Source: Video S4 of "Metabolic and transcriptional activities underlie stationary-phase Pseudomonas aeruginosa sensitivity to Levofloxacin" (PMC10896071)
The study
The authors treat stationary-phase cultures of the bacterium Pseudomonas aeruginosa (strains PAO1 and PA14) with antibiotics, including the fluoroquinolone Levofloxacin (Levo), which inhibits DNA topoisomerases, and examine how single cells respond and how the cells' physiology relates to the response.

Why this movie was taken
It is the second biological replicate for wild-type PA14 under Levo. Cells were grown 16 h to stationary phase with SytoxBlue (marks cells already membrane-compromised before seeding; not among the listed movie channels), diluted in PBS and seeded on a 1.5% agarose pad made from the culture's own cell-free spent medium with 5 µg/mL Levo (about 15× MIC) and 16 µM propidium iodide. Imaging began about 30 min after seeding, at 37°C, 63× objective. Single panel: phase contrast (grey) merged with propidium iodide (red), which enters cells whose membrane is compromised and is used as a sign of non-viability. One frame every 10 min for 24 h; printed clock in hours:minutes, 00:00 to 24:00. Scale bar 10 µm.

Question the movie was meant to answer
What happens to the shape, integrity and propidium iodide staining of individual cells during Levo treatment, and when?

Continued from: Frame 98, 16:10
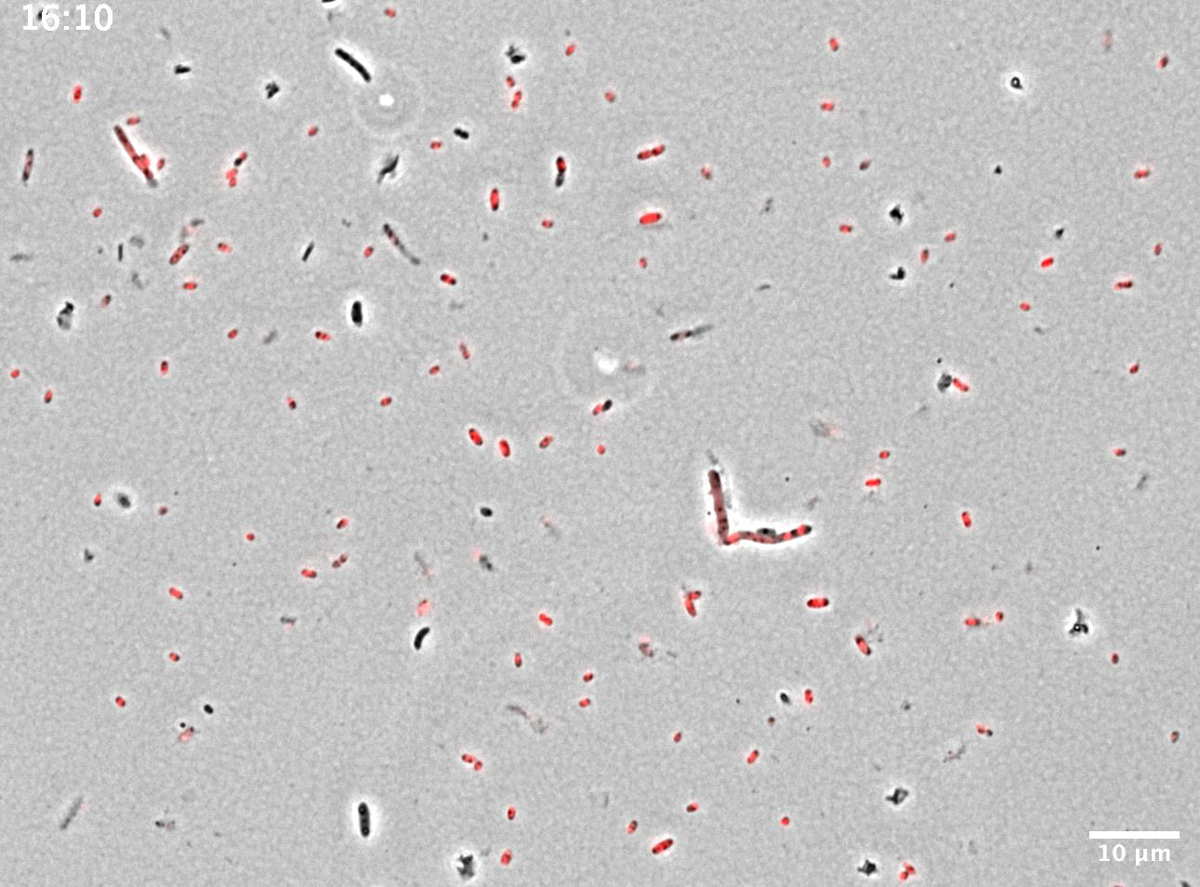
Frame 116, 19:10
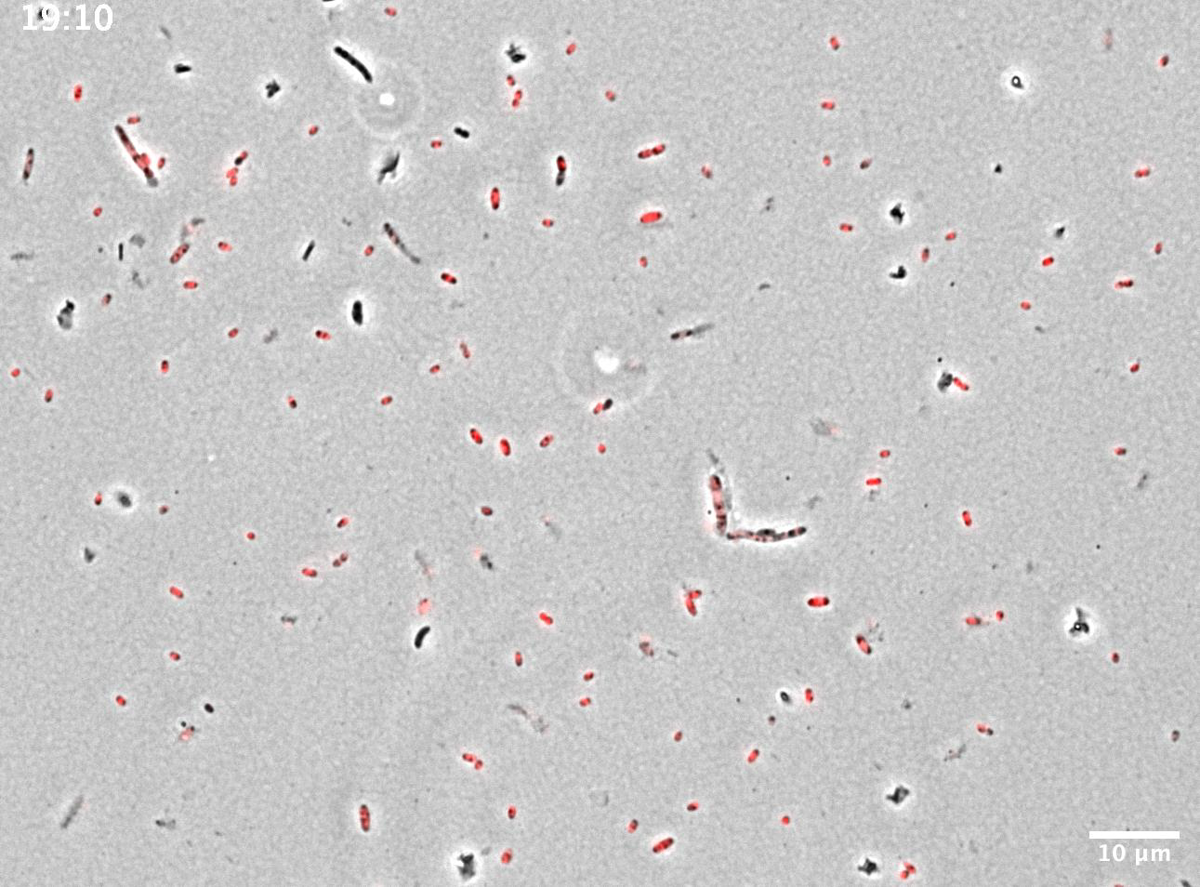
Death has slowed to isolated membrane failures, and I see no new lysis or growth. Two cells that had stayed dense and unstained now admit propidium iodide, at different speeds. A thick rod is stained by 16:40 and bright by about 17:40, keeping its shape. A short cell stays dense until 17:10, then begins to pale and to take up dye together from about 17:20–17:30, brightening steadily to 19:00. Parallel change suggests a small leak that lets cytoplasm out and dye in at the same time. Staying dense and unstained for 16 h was thus no guarantee of survival, and death without growth is still possible this late.

In the dead long lineage, the patchily stained arm progressively loses dye from about 17:10, leaving dense spots in a pale, slightly thinner rod, while the adjoining rod also pales. Nucleic acid is probably being degraded or leaking out as the wall persists. A handful of rods remain dense and unstained, dormant or already inert.

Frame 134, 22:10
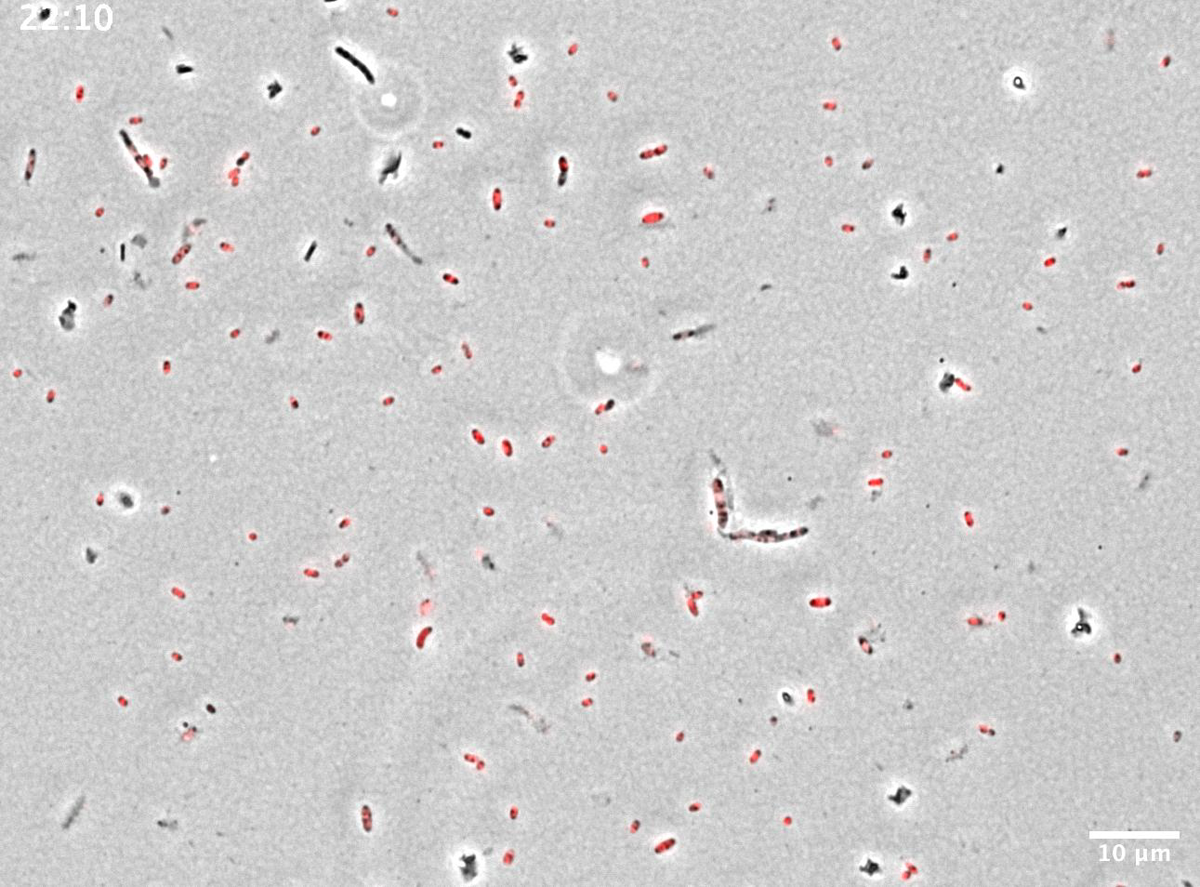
Late death continues as isolated membrane failures in non-growing cells, with no new lysis or growth that I can see. Two of the remaining dense, unstained rods now give way. A thick rod excludes propidium iodide through 20:10 and is clearly stained one frame later, at 20:20. It goes on losing phase density until 22:10, when it shows dark internal patches, so much of its cytoplasm probably leaks out after dye enters. A curved rod begins to stain faintly around 20:30 and brightens steadily to 22:10, suggesting that its barrier fails gradually. Both keep their rod shape, so their walls hold. The same kind of failure can therefore take about 10 min in one cell and hours in another.

Older corpses keep decaying: the patchily stained arm of the long lineage and an elongated rod elsewhere lose more dye, as nucleic acid is probably degraded or lost. One long, dense rod and a short constricted pair still neither stain nor grow; only regrowth without drug could show whether they are viable.

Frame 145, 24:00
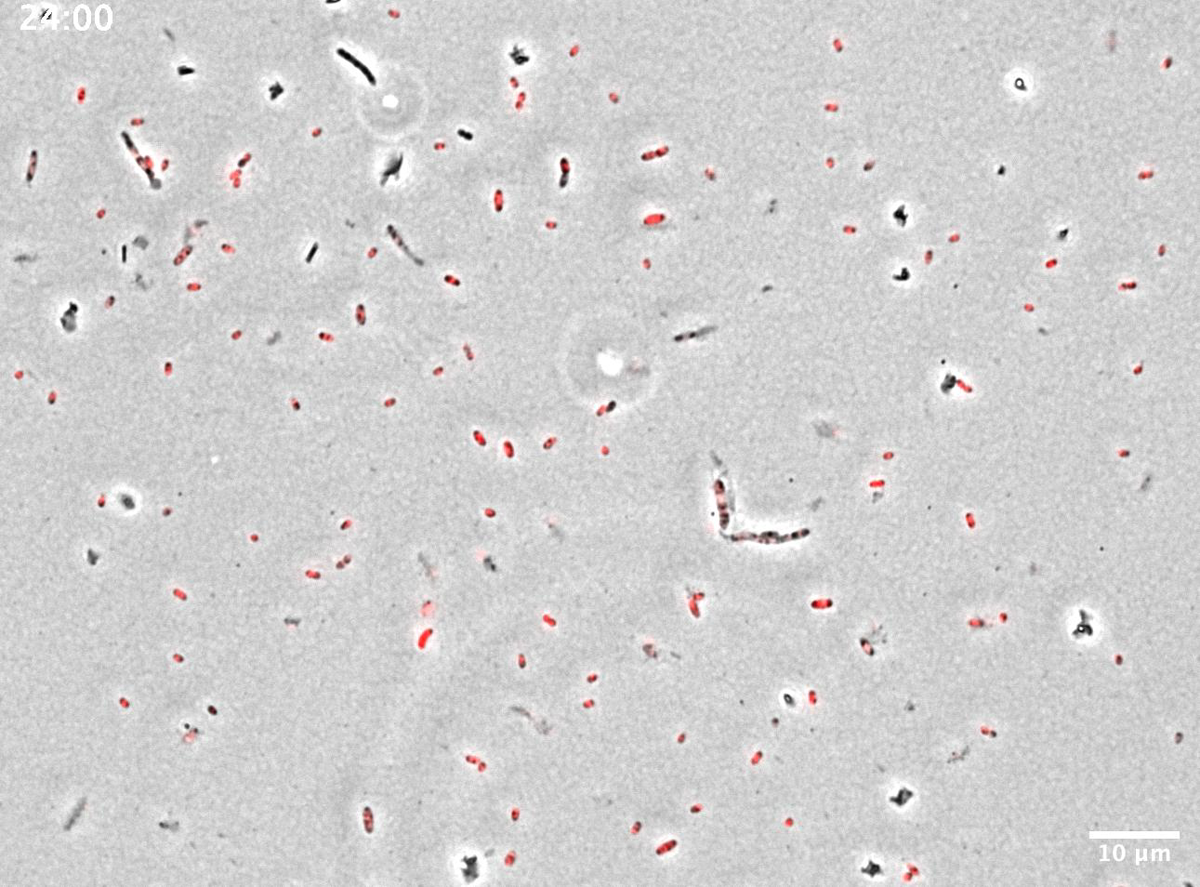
The population has almost reached an end state: I see no new lysis or growth in these last two hours. The clearest change is in the curved rod that began staining around 20:30. Its propidium iodide signal keeps rising until about 23:00 and then stays bright, while its dark phase interior fades and its shape holds. Its barrier therefore failed over roughly two and a half hours, with dye reaching the nucleic acids before much cytoplasm was lost, as in the thick rod earlier. The intact wall probably lets small molecules and protein leak out slowly. One short, still dense cell also becomes faintly stained, so barriers are still failing, very slowly, at the end.

The dead long lineage barely changes, so its standing walls and condensed contents decay slowly.

After 24 h, the long dense rod, a short constricted pair and the dark partner in a half-stained pair still exclude dye without growing. Their membranes have outlasted those of most cells, but they could be dormant persisters or inert cells whose barrier has not yet failed.

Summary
Levofloxacin traps topoisomerases on cleaved DNA, and how each stationary-phase cell dies probably depends on whether it resumes growth and on how wall and membrane fail. At 00:00 most cells are short, dense and exclude propidium iodide; about a fifth are already stained. By 03:00 many rods have lengthened two- to threefold, while about three-fifths of the population has stained, many of them still short. Lysis begins at 01:50 and is most frequent from about 02:20 to 04:10, usually complete within 10–20 min; rods caught as spheres already hold dye. After about 05:00 membrane failure inside a standing wall takes over. One lineage grows to two roughly 9 µm arms by 10:10, stalls by 13:10 and loses both arms between 13:30 and 13:50. Isolated, non-growing cells begin staining as late as 20:30, one short cell stains faintly by 24:00, and corpses slowly lose dye and density. A few dense, unstained cells remain, of unknown viability.

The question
The movie answers this clearly for visible fates and partly for death. Cells elongate (04:10, 10:10), burst into weakly stained remnants, sometimes through a stained sphere (mainly 02:00–04:10), or stain while keeping their rod shape (throughout, dominant by 10:10). Late changes are single membrane failures (19:10, 24:00). Timing is limited by 10-min intervals, which hide some rounding, and by about 30 min of unseen drug exposure. Propidium iodide misses some death: remnants stain weakly and old corpses fade. Without the SytoxBlue channel or an untreated pad, I cannot separate early drug killing from cells already dying, and unstained cells at 24:00 were not tested for regrowth. The study's recA-null PA14 movies show elongation and late staining but almost no sudden collapse, which supports a RecA-dependent lytic route such as the pyocin endolysin (PMC4834629).

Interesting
1. Touching sisters often die differently or hours apart: one half-stained pair keeps its dark partner from 00:00 to 24:00. Cell state, such as ATP or lytic-gene expression, may set the threshold. I am confident of the divergence, not its cause. Pyocin-promoter and ATP reporters, plus an endolysin mutant, would test this.

2. Cytoplasm retracts within two long rods, leaving pale gaps that refill as dye enters (11:40 and 14:10). One gap opened at 08:00 and closed within 10 min, six hours before staining, so the state is reversible. It resembles the condensation that fluoroquinolones cause in E. coli through small membrane leaks (PMC8055701); the sharp stain edge at 14:10 suggests a septum beside the gap. Fairly confident of the sequence, less of the cause. Membrane, wall and cytoplasmic-protein labels with voltage dyes would order the steps.

3. Dense, angular bodies and straight needles enlarge on the pad, visibly by 07:10 and up to 24:00. Several start at small specks between cells and I matched none to a lysed cell, so they may be crystals of phenazines, drug or medium salts. Low confidence, as drying could do this. Cell-free pads, phenazine-null mutants and Raman spectroscopy would distinguish these.

